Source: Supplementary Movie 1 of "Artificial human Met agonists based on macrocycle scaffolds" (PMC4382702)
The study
The authors select small ring-shaped peptides (macrocycles) that bind the human receptor Met, whose natural ligand is hepatocyte growth factor (HGF). They link the peptides in pairs with chemical cross-linkers of different lengths and test what these dimers do to Met signalling and to the behaviour of human cells.

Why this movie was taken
It is the wound-healing assay. Confluent monolayers of normal human epidermal keratinocytes (NHEK) were scratched with a pipette tip, washed, and kept in growth medium without EGF. Six panels, greyscale, with no fluorescent marker described. Top row: Mock (unstimulated), hHGF (recombinant human HGF, 0.25 nM, positive control), aMsD4-C6 (dimer with a scrambled peptide sequence, negative control). Bottom row: three test dimers, aML5-PEG3, aMD4-PEG11 and aMD5-PEG11 (dimers at 100 nM; PEG3 and PEG11 name the linkers). Cells were followed in a real-time culture monitoring system over 50 h; no clock is printed and the frame interval is not given. Scale bar 500 µm.

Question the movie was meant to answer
How does the scratched area change over time under each treatment, and do the treatments differ?

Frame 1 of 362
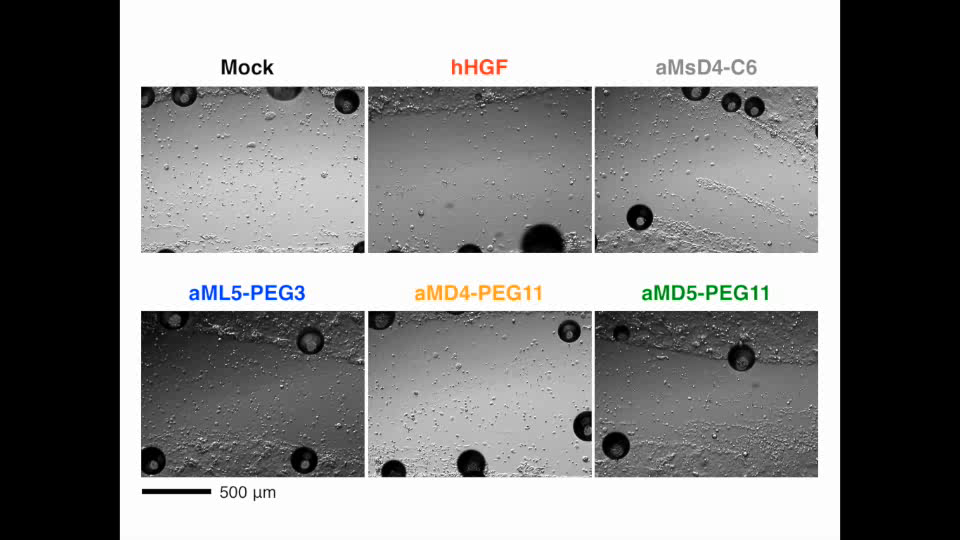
Each panel holds a sheet of normal human epidermal keratinocytes, the cells that resurface wounded skin. Removing their neighbours frees the margin cells, which normally flatten, extend lamellipodia and crawl onto the bare substrate, drawing followers through their junctions. Growth factors set how strongly they do this. In skin, HGF comes mainly from mesenchymal cells and acts on Met, a receptor tyrosine kinase; bringing two Met molecules together lets them phosphorylate each other and signal through Gab1, PI3K and ERK toward motility and growth. With EGF left out, a major competing drive is reduced, although keratinocytes' own EGFR ligands may still support some migration. The experiment asks whether paired Met-binding macrocycles can change closure, and whether peptide and linker matter, with scrambled dimer controlling for non-specific effects.

The sheets are newly wounded: crowded, rough-textured cells border nearly bare gaps, with no obvious broad lamellae advancing from the margins. Small rounded bodies scattered across the gaps are probably detached or damaged cells. The wounds start unequal, roughly 1 mm across in Mock but nearer 0.5–0.6 mm in aMD5-PEG11, and the scrambled-control gap retains a strip of cells that could seed closure from within. Each wound must therefore be judged against its own start. No treatment effect can be read yet.

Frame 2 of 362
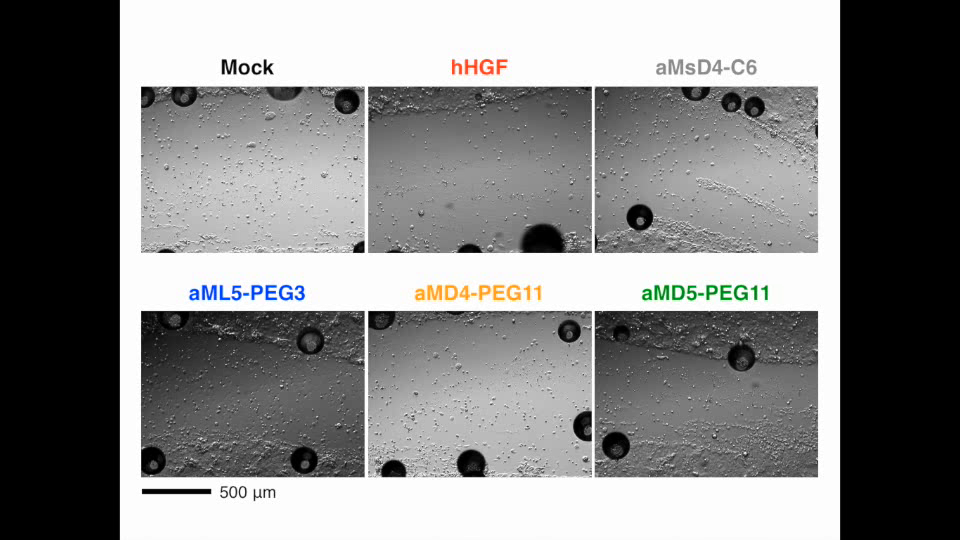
The keratinocyte sheets cannot yet show any response, because this is still the opening time point: the same image is held, merely sharper, so no culture time has passed. The unmoved wound margins and the absence of new lamellae therefore say nothing about whether HGF or the test dimers have acted. In primary human keratinocytes Met signalling starts within minutes of HGF, and genes that support migration, such as HB-EGF, are switched on within the first hour (PMC3436837), well before a sheet needs to have moved far. These unlabelled images report only cell shape and position, so that early signalling would be invisible here in any case.

The rounded bodies in the gaps and the strip of cells in the scrambled-control wound also keep their places, but in a held image that cannot show whether they are attached, floating or alive.

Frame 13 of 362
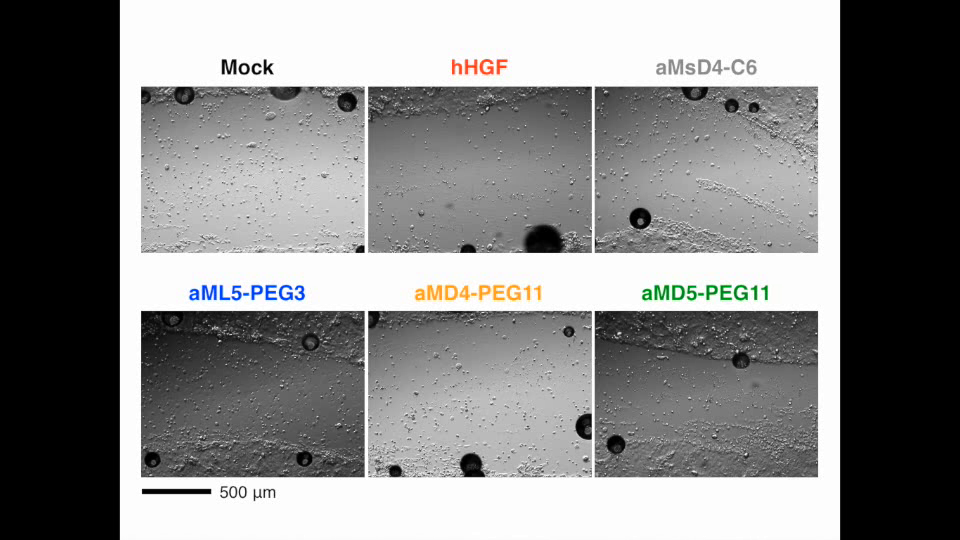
Keratinocytes given HGF are already starting to move. At the first new time point, about 1 h in if the images are spread evenly over 50 h, their upper sheet has shifted roughly 10 µm into the wound while the loose bodies in the gap stay fixed, so the cells moved rather than the field. Both aML5-PEG3 margins and the upper aMD5-PEG11 margin shift by only a few micrometres, close to what can be resolved. Mock, the scrambled control and aMD4-PEG11 show no advance relative to their own debris. Such an early start fits known keratinocyte behaviour: HGF triggers protein signalling within minutes and a migration programme within the first hour (PMC3436837). No broad lamellae can be made out at this scale.

The strip of cells in the scrambled-control wound and most loose rounded bodies stay put without obvious spreading, so most are settled on the substrate.

The dark spheres, probably air bubbles, shrink in every condition, controls included, uncovering cells rather than showing sheet growth.

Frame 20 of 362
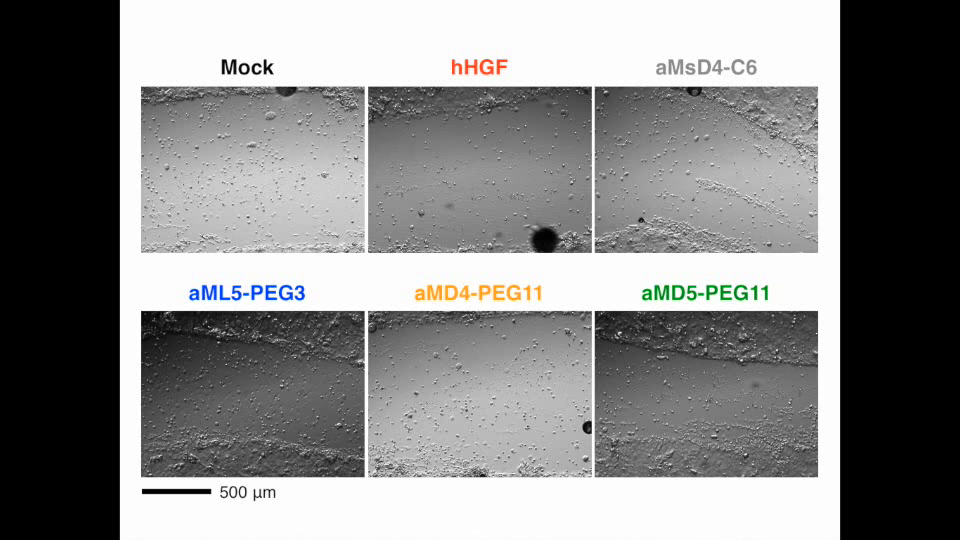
HGF-treated keratinocytes keep crawling from above, another 10 µm or so in about an hour, so their upper margin now stands roughly 20 µm ahead of its start. This is a slow, whole-sheet shift at about the pace expected of collective migration, and it means that HGF shortens or removes the lag. Both aML5-PEG3 margins creep in by a few micrometres and those of aMD5-PEG11 by 1–3 µm. Mock, the scrambled control and aMD4-PEG11 still hold their margins. The test dimers could simply be slower to engage Met, but shifts this small cannot rank them.

Most bubbles have now dissolved or shrunk, exposing margin cells they had hidden; this is not new growth. One still covers part of the lower HGF margin, so that stretch cannot yet be judged.

The rounded cells in the gaps, and the strip in the scrambled-control wound, kept their arrangement while the bubbles changed, so most rest on the substrate. They have not obviously flattened, and their viability remains open.

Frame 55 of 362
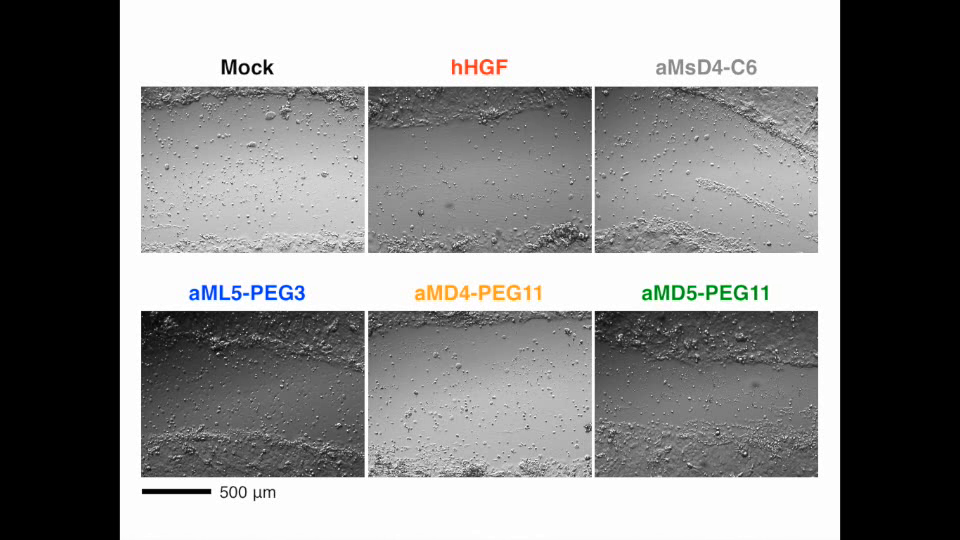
Migration is now under way in all Met-stimulated wounds, not only with HGF. By about 7 h, HGF-treated sheets have moved in by roughly 50 µm from each side, continuing their early start at about 10 µm/h. aML5-PEG3 cells have accelerated to a similar advance on both margins, and aMD5-PEG11 cells move in from both sides too. aMD4-PEG11 cells are just starting, by about 20 µm at each margin. Mock moves by about 10 µm, mainly at its lower edge, and the scrambled control hardly at all. The dimers' later onset may mean slower or weaker Met engagement, but one wound each cannot show it.

Front cells have probably built new adhesions to pull on the substrate while junctions keep followers attached, since the cells advance without obvious scattering. Individual lamellipodia remain unresolved.

The dissolved bubble exposes a clumped patch at the lower HGF margin, so its first appearance is not growth. Most isolated rounded cells and the scrambled-control strip still have not spread, although one lone cell in that wound stretches into a spindle, so the bare substrate can support spreading.

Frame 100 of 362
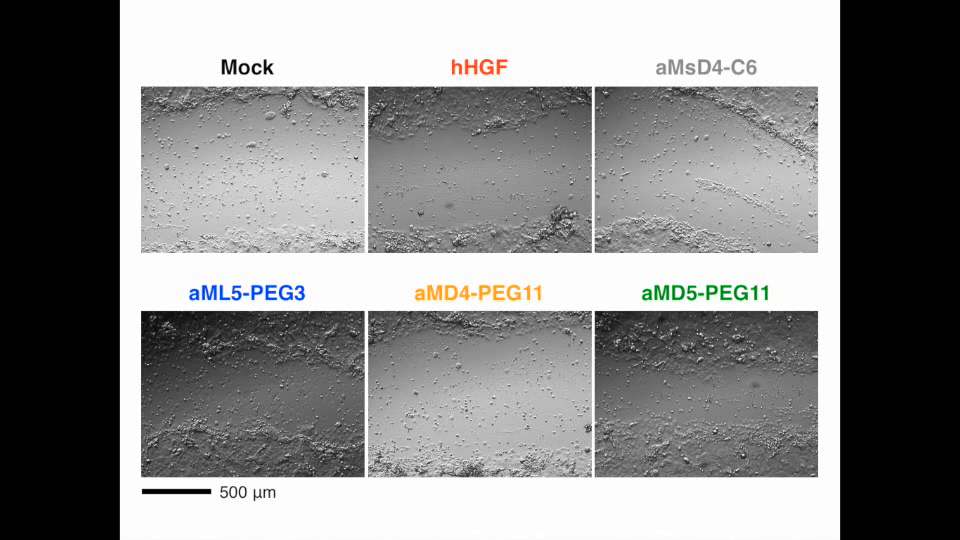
Sheet migration is now established, and treated wounds are separating from controls. Between about 7 and 13 h the keratinocytes close the gap by roughly 110–120 µm with HGF, aML5-PEG3, aMD4-PEG11 and aMD5-PEG11 alike, near 20 µm/h for the two margins together. The upper HGF margin gains about 60 µm and the lower about 50. aMD4-PEG11 cells, slow to start, now match this, with the upper margin leading. Both aMD5-PEG11 margins contribute. Mock gains only some 20 µm and the scrambled control hardly moves, which argues against a non-specific effect of peptide dimers and fits the test dimers pairing Met, although receptor activation itself is not visible here.

The sheets stay continuous, so junctions probably still transmit pull from front to followers. Scattering, which HGF causes in some other epithelial cells, is not evident. At the lower HGF margin, the clumped patch gathers into a compact mound and shifts toward the gap, probably carried and squeezed by moving cells beneath; its forward position overstates the true front there.

Most isolated rounded bodies and the scrambled-control strip do not spread. A few cells inside the aMD4-PEG11 gap shift and flatten, but too few to matter for closure.

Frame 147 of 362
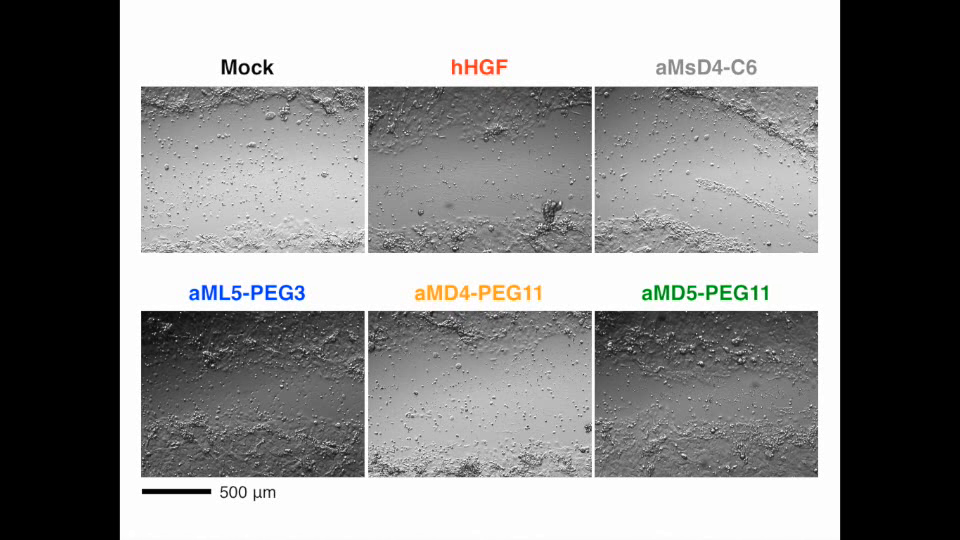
Closure continues in the wounds given HGF or a test dimer, and the dimers now keep full pace with HGF. From about 13 to 20 h the two HGF margins gain roughly 55 and 40 µm, some 14 µm/h together, a little slower than before. aML5-PEG3 and aMD5-PEG11 close by about 90–105 µm, and aMD4-PEG11 by about 140 µm, led by its upper margin. Mock is no longer idle: its lower margin sends out a lobe of flat cells and gains about 50 µm, as much as the lower HGF margin, and the scrambled control's lower edge gains about half that. Unstimulated keratinocytes can therefore migrate, but later and locally.

The front is also changing form. With HGF, a clump that marked the upper edge moves forward only a little while flatter cells pass beyond it, and similar smooth bands lie ahead of the rough ridges in the dimer wounds. Front cells are therefore probably spreading and crawling faster than the crowded tissue behind them, stretching the sheet; any contribution from division cannot be resolved. Contacts still appear to hold, with no obvious scattering.

The clump at the lower HGF margin tightens further into a mound, probably compacting passively. Inside the aMD4-PEG11 gap, a few lone cells elongate and wander without joining the sheet.

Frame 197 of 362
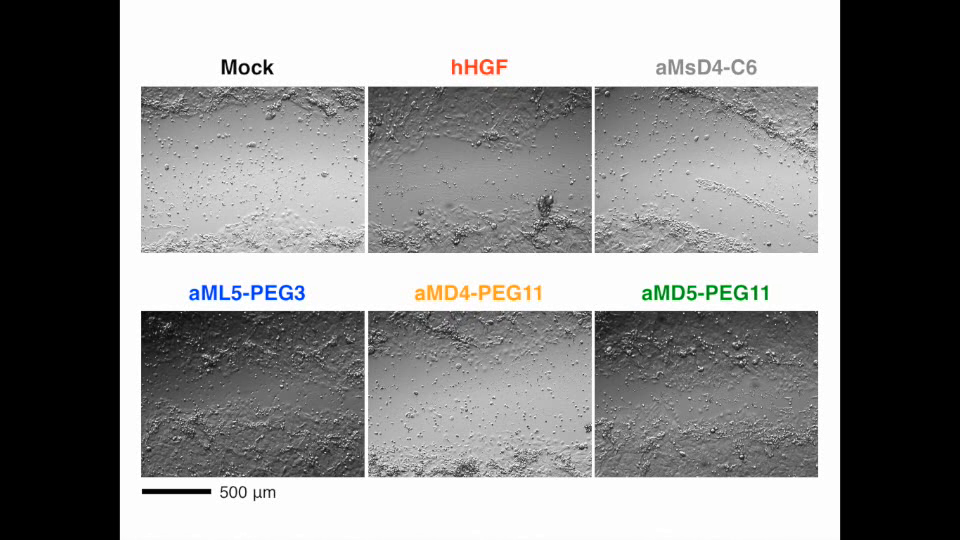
Keratinocytes given HGF or a test dimer keep closing their wounds from both sides. With HGF, each margin gains about 40 µm between about 20 and 27 h, and the lower one carries broad, smooth-edged lobes of flat cells. The lobes lie ahead of the crowded cells, consistent with leader cells spreading and pulling followers through intact junctions.

The opposing aML5-PEG3 and aMD5-PEG11 sheets come close together in places, and a pointed group of cells still leads the lower aMD5-PEG11 margin. Its wound began narrow, so nearness to closure does not make this the strongest dimer. The reverse holds for aMD4-PEG11: its gap is wide because it began wide, yet its margins gain about 50 and 40 µm, matching HGF, with flat cells spreading ahead of the lower ridge.

Mock's lower bulge advances another 20 µm, the scrambled control's slightly less. This basal drive may come from autocrine EGFR ligands or from HGF, which wound keratinocytes may themselves release (PMC5399375). The stimulated drive need not mean Met stays active: in primary human keratinocytes HGF–Met is needed only early, and autocrine EGFR and integrin signalling then sustain migration (PMC3436837). The scrambled-control strip still does not spread.

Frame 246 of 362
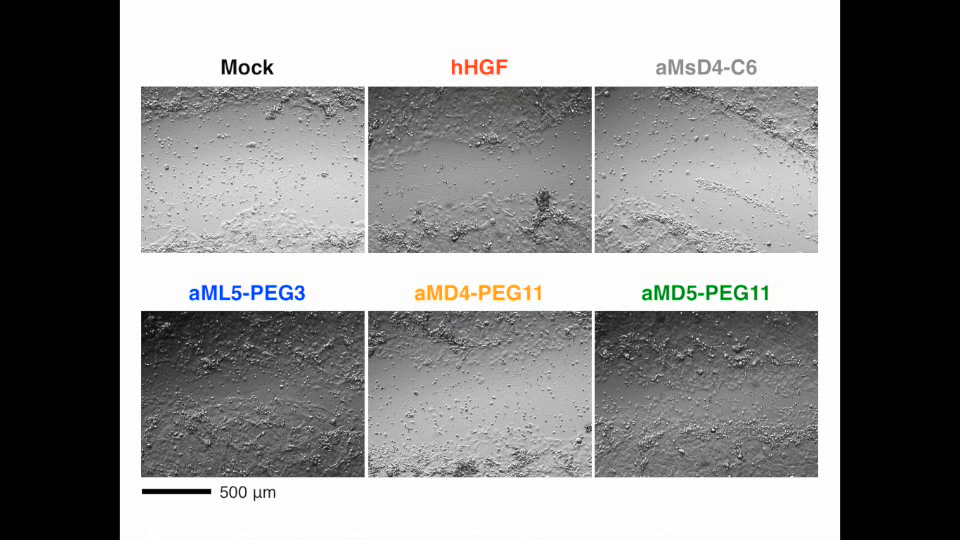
Met-stimulated sheets keep closing well past the initial response to wounding, but more slowly. With HGF, flat keratinocytes advance from both margins, the lower lobes merging into a broader front, and the gap shrinks by about 80 µm in about 7 h, 11 µm/h for the two margins together against nearly 20 µm/h around 10 h. Depleted ligand, receptor downregulation, stretched followers or rising crowding could each slow them; none is imaged.

aMD5-PEG11 cells are the first to reach across: flat cells from opposite sides come together in places, leaving separate pockets, helped by the narrow start. aML5-PEG3 keeps a longer, uneven channel, closed at one end. Where fronts meet, new junctions should halt them by contact inhibition.

aMD4-PEG11 cells slow as well, gaining about 20 µm from above and 25 µm from below, so both edges contribute about equally.

Mock and the scrambled control also advance at their lower margins by about 20 µm, flat cells bulging ahead of the crowded ridge, while their upper edges hardly move. Both retain some migratory capacity, probably limited by weak growth-factor input and edge damage. The scrambled-control strip still neither spreads nor seeds closure.

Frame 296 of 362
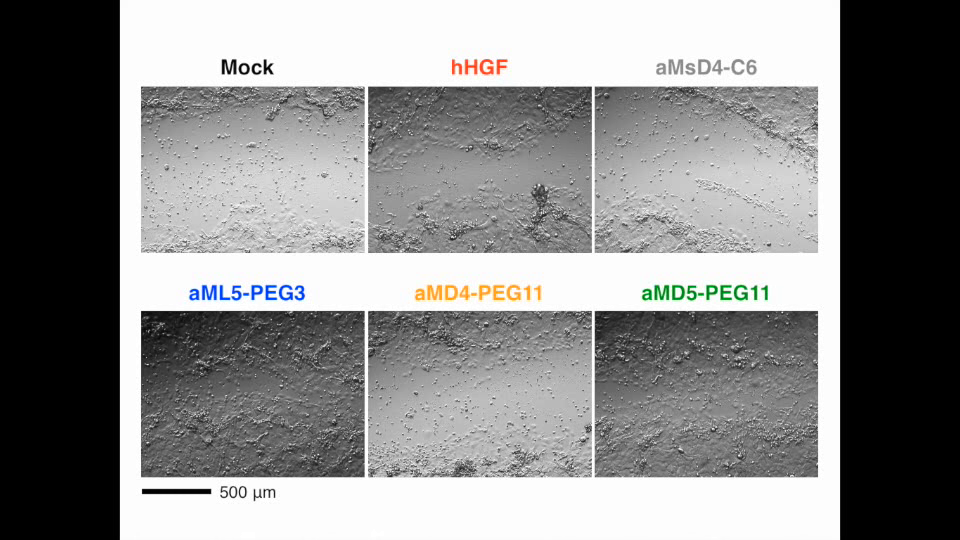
Keratinocytes under aML5-PEG3 are moving from migration toward closure: the opposing sheets now appear to meet over nearly half of the wound's length, leaving a shallow smooth pocket. Where they touch, new E-cadherin junctions would normally suppress further protrusion and join the sheets, but junctions are not visible here. The aMD5-PEG11 sheets, already touching in places, bridge over slightly more of their channel, leaving a main pocket at one end. With HGF, flat cells gain about 70 µm across both sides, yet a gap near 285 µm remains, so the drive has weakened without running out.

The aMD4-PEG11 sheet gains only 15–20 µm at each margin, clearly slower than it was around 13–20 h. Mock's lower margin pushes inward by about 20 µm and the scrambled control's slightly less, while their upper edges barely move. Late in the assay, then, aMD4-PEG11 differs from Mock mainly through what its cells achieved earlier, and through an upper edge that still moves.

The clump on the HGF margin remains a compact mound on a narrow base, probably because cohesive cells hold together while their neighbours spread around them. The scrambled-control strip remains unspread.

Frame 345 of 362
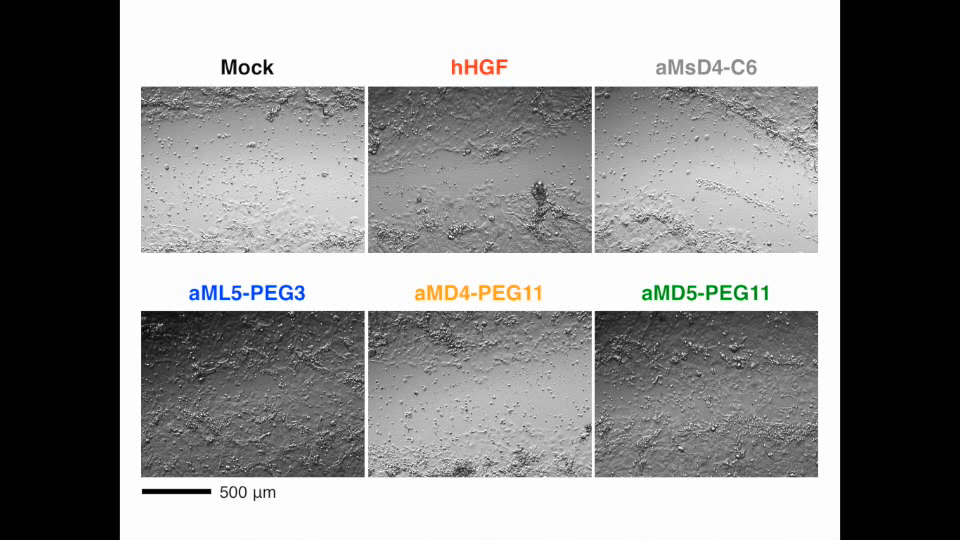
Keratinocytes under aML5-PEG3 are completing resurfacing: textured cells extend the stretch where the sheets have met, leaving a smooth remnant up to about 100 µm across over some 40% of the wound's length. The front is sealing progressively along its length. The aMD5-PEG11 sheets also bridge more of their narrow channel, though an open pocket persists at one end. The rough ridges behind these fronts shift little, so closure probably still relies on spreading and crawling of the flat front cells; proliferation may help but cannot be separated here.

HGF-treated cells press in from both sides but at only about 6 µm/h together, a third of their early rate, and leave a gap near 250 µm. aMD4-PEG11 slows to a similar 5 µm/h. Mock and the scrambled control gain slightly at their lower margins and remain wide open.

The pattern fits an early, strong trigger from the test dimers and HGF that then fades, rather than constant drive. Met activation is the likely trigger, but the movie does not report it, and migration of human keratinocytes can outlast Met signalling by switching to EGFR and integrins (PMC3436837). Unequal starting gaps and one field per treatment limit any potency ranking.

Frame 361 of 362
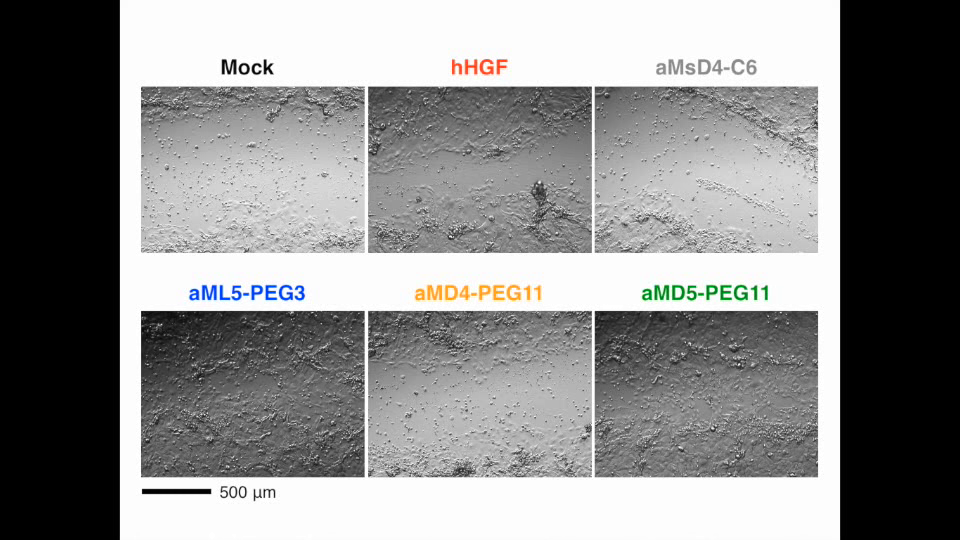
Keratinocytes are still moving inside every sheet, although no margin gains a clear distance. Only one new time point, about 1 h, separates this view from the last, after which the final image is held. Over that hour cell positions within the sheets change almost as much as in the preceding hours, while the bare gaps and their debris stay fixed. The cells are therefore alive and motile, even where sheets have met; migration has slowed at the margins, not ended.

The end state shows aML5-PEG3 cells covering almost the whole wound, with a smooth remnant in the middle. aMD5-PEG11 cells leave a pocket at one end after their narrow start, and HGF-treated cells a band of roughly 250 µm. Mock and the scrambled control stay widely open. aMD4-PEG11 cells leave a gap near 430 µm, but from a start about twice as wide, so they travelled nearly as far as those given HGF. The scrambled-control strip never spread.

Closure thus came from coherent sheets moving in from the margins. It fits dimers pairing Met, which aMD5-PEG11 has been shown to do in other human cells (PMC6220203), but receptor phosphorylation, Met-inhibitor controls and replicate wounds would be needed to establish mechanism and ranking here.

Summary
Keratinocytes resurface a wound by crawling from its margins as connected sheets, and growth factors set the pace; HGF acts through Met. Assuming one image per hour over 50 h, HGF-treated cells began moving within the first 1–2 h (frames 13–20), about 10 µm/h at the upper margin, while aML5-PEG3 and aMD5-PEG11 cells only crept. Shrinking bubbles uncovered cells then, which was not growth. By about 7 h (frame 55) both margins advanced with HGF, aML5-PEG3 and aMD5-PEG11, and aMD4-PEG11 was starting. Around 7–13 h (to frame 100) all four closed at about 20 µm/h, both margins together.

From about 20 h (frame 147), flat cells spread ahead of crowded ridges and Mock's lower margin sent out a lobe. Closure then slowed, to about 6 µm/h with HGF by 41–48 h. aMD5-PEG11 sheets first touched in places by about 34 h (frame 246) and aML5-PEG3 sheets met over nearly half the wound by about 41 h. At the end aML5-PEG3 kept a small remnant, aMD5-PEG11 a pocket, HGF a gap near 250 µm and aMD4-PEG11 one near 430 µm. Met activation probably explains the difference from controls, but signalling was not imaged.

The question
Mostly yes. The scratched area shrinks far more with HGF and the test dimers than in the controls. From the first hours to 48 h, the HGF gap falls from roughly 820 to 250 µm, aML5-PEG3 from about 590 µm to near closure, aMD5-PEG11 from about 490 µm to near closure, and aMD4-PEG11 from about 950 to 430 µm. Mock goes only from about 900 to 720 µm, and the scrambled dimer closes by about 100 µm. What remains open depends strongly on the start: between about 4 and 20 h all four active treatments close a similar 250–300 µm, against about 100 µm in the controls. aMD4-PEG11 is therefore not clearly weaker than HGF, only slower to start and wider at the outset. Ranking the dimers is not possible, given unequal starts, one field each and no visible replicates.

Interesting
First, stimulated closure is fastest near 7–20 h and then fades while gaps remain open, so contact inhibition at the front cannot be the only brake. In primary human keratinocytes Met is needed only early, and autocrine EGFR and integrin signalling then carry migration (PMC3436837). Ligand loss, receptor downregulation or stretched sheets may explain the slowing here. The slowing is clear, its cause uncertain. Adding fresh ligand, or a Met or EGFR inhibitor, at 20 h would separate these.

Second, opposite margins respond unequally: the lower edge leads in Mock and the scrambled control, the upper in aMD4-PEG11 (about 290 against 200 µm), and crowded ridges lag while flat cells extend beyond them in controls and treated wounds alike. Scratch damage, local density or differentiation may set competence to migrate. I am confident of the pattern, less so of the cause. Barrier-insert wounds with viability, keratin 14 and involucrin staining and EdU would test this.

Third, the strip of cells inside the scrambled-control wound never spreads, though a lone cell in the same gap stretches into a spindle and a few lone cells elongate and wander in the aMD4-PEG11 gap. Bare substrate is therefore not the barrier, and death or damage of the strip is likeliest, with moderate confidence. A viability dye, and HGF added to deliberately made islands, would test it.

